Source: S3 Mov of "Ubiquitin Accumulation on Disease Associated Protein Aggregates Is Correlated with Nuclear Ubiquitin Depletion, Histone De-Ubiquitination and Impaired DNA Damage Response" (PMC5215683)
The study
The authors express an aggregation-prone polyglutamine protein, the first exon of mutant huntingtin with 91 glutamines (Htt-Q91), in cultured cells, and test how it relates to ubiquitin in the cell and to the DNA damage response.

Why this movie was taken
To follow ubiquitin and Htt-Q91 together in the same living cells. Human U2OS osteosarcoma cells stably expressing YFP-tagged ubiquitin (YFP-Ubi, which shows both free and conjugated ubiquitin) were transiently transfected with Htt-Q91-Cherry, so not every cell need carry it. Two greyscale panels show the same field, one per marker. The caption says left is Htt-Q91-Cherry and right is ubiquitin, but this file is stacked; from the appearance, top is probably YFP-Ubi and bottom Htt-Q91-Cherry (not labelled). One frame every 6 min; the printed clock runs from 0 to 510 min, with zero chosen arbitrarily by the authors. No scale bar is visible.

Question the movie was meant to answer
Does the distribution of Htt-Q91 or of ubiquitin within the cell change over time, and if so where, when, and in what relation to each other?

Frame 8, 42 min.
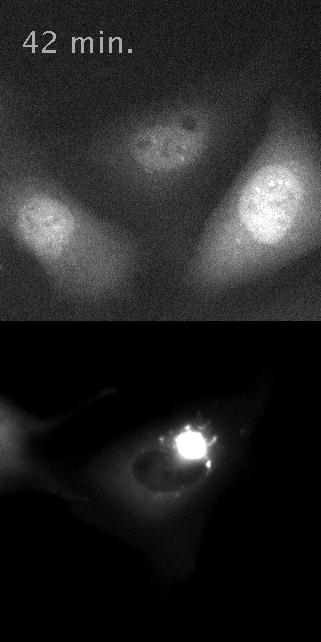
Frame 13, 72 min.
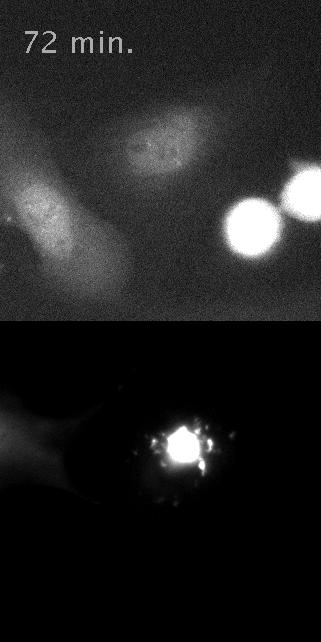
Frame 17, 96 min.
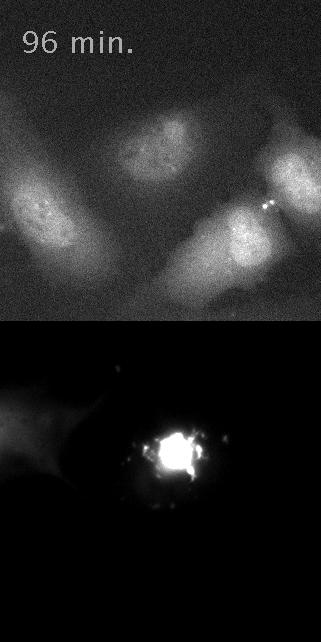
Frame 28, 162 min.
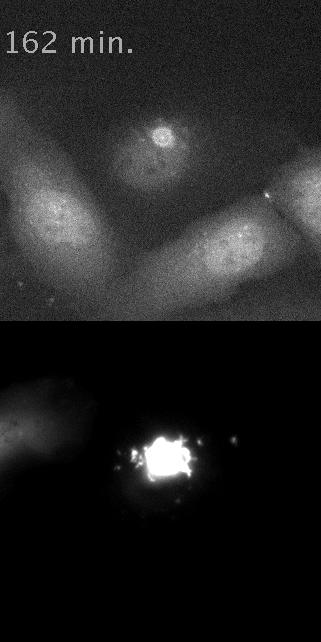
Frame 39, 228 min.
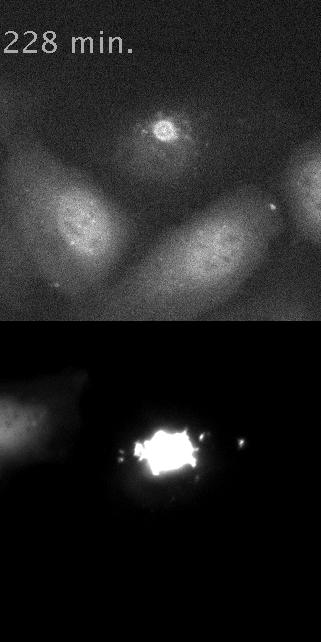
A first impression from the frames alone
A small Htt-Q91 body seems to travel around the nucleus toward the inclusion over about three hours, while a companion is lost. Seen: at 54 min two faint Htt-Q91 dots lie at the nuclear margin far from the inclusion. One is followed plausibly through 126, 162, 186 and 204 min as it shifts along that margin toward the inclusion's side. Its companion is not found after about 144 min. The notes treat later remodelling as slight. Inference: slow dynein transport, attachment to a rotating nucleus, or a body sliding on the nuclear envelope could carry it. The loss could be dissolution with monomer recaptured by the large inclusion, local clearance, or defocus. Nucleation and capture explain the fast phase, but a slow delivery phase may follow.

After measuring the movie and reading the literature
A small huntingtin clump creeps round the nucleus
In one cell, one small clump of mutant huntingtin shifted along the edge of the nucleus over about an hour and a half and came to rest against another clump beside the main inclusion, but the path cannot be told from random wandering, and a neighbouring clump that faded was probably not lost.

When mutant huntingtin collapses into an inclusion, small satellite bodies remain. The first reader saw one on the far side of the nucleus appear to travel towards the inclusion over three hours while its companion vanished. I asked whether it moved, whether the nucleus merely turned, and whether the companion was lost.

First, what fails or is missing. A path aimed at the inclusion is not established: the distance between this body (B) and the body it finally met (C) shrank in only 9 of 15 steps, and random signs give so large a net change about one time in eight. Of five satellites followed through frames 9-42, only B came clearly closer to the inclusion centre and two moved away. No drug or marker tests the mechanism. The other Htt-Q91 movies could not test it: linking failed in S5, and in S6 several bodies approach the inclusion but without nuclear landmarks.

What stands is that one body in one cell moved relative to its nucleus. B is visible in every six-minute frame from 48 to 216 min with stable brightness. Nucleoli in the ubiquitin panel serve as landmarks. The nucleus turned 5-8 degrees; two further templates agree. B shifted about 45 degrees in that frame, nearly all between 108 and 204 min. Independently of registration, B closed from about 25 pixels to contact with C. Nuclear rotation and inclusion drift are thus not the cause. It then stopped beside the inclusion as a separate body, so capture is not shown.

Some measurements favour passive carriage. The inclusion and a left satellite shifted 13-17 degrees in the same sense, A and B kept a steady gap for an hour, and the nuclear edge near B moved outward. Random movement, local flow and nuclear reshaping can together account for the path; motor transport is possible but unneeded.

The companion (A) lost almost ninety per cent of its signal in one step, 126 to 132 min, while B and a distant satellite were unchanged. From about 204 min a dot stood out near A's expected place, lasted to the end and brightened. Leaving the focal plane is the simplest account; foci in the gap are not above noise, so identity is unproven.

The source paper uses this movie only for ubiquitin; Fig 1A does not show these bodies. Lu and colleagues already show small polyQ clusters moving mostly at random, fusing and gathering at an aggresome. What is new is one hour-scale track against nuclear landmarks: real, modest, and a case of a known kind.

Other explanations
1. Nuclear rotation carries the dot: 0.05. Three templates give 4.6-8 deg against about 45 deg.
2. Drift of cell or inclusion alone: 0.03. C keeps its nuclear angle while B moves.
3. Different dots in succession: 0.03 for B; open for A.
4. Random or confined movement without target: 0.45, the leading account of the path; not rejected.
5. Local perinuclear flow or contraction: 0.3. For: inclusion (17 deg) and a left satellite (13 deg) shift in the same sense, and the A-B gap was steady at 15-18 px over f13-22 while both advanced, as if carried together. Against: C barely moved, so it cannot be uniform.
6. Nuclear deformation by the growing inclusion: contributory, 0.25; the nuclear edge near B moved outward.
7. Directed motor transport: 0.2. (Rivals 4-7 can act together.)
For A's fading: out of the focal plane 0.5; break-up or dissolution 0.3; later dot is a new body 0.2. Bleaching and global defocus are excluded by B and the right satellite (width 2.88 to 2.92). Merger into B: no flux gain.

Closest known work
Nearest opened: PMC6322900 (Lu 2018, passages). Same: small polyQ clusters move, mostly at random, meet and fuse, and gather round a perinuclear aggresome; isolated clusters lie at its periphery. Differs: tracking there is over 24 s at 5 Hz; the 15-h, 15-min series was used for fluorescence. Under 3% moved actively, about 1 um/s. What is left as new here is only one hour-scale track measured against nucleoli.
PMC4785097 (opened, passages): inclusion first, fibrils later; inclusion glare hides dim bodies; no satellite track found in passages.
PMC9033585 (opened, keyword search gave no match; abstract only): aggresome assembly at the centrosome.
Abstracts only: PMC8368079 (yeast inclusion growth by random collision), PMC2593798 and PMC11329780 (nuclear envelope distortion or rupture).

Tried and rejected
My first draft called the motion continuous sliding and argued that A and B moved at different times. Rechecked: A closed on B only in f9-13 (24 to 15 px, and A is elongated so its peak may switch ends), then the gap stayed 15-18 px to f22; that argument is withdrawn. I also wrote from viewing that S6 bodies mostly keep their places; linking shows several approach the inclusion. Registration after f37 failed. The first template mask missed the part of the nucleus under the inclusion, so absolute angles are off-centre. Unseeded detection in f8 was swamped. Micrometres were avoided: the movie has no scale bar and the Fig 1A bar would make the nucleus implausibly small. B's flux after f38 includes C and glare and was not used.

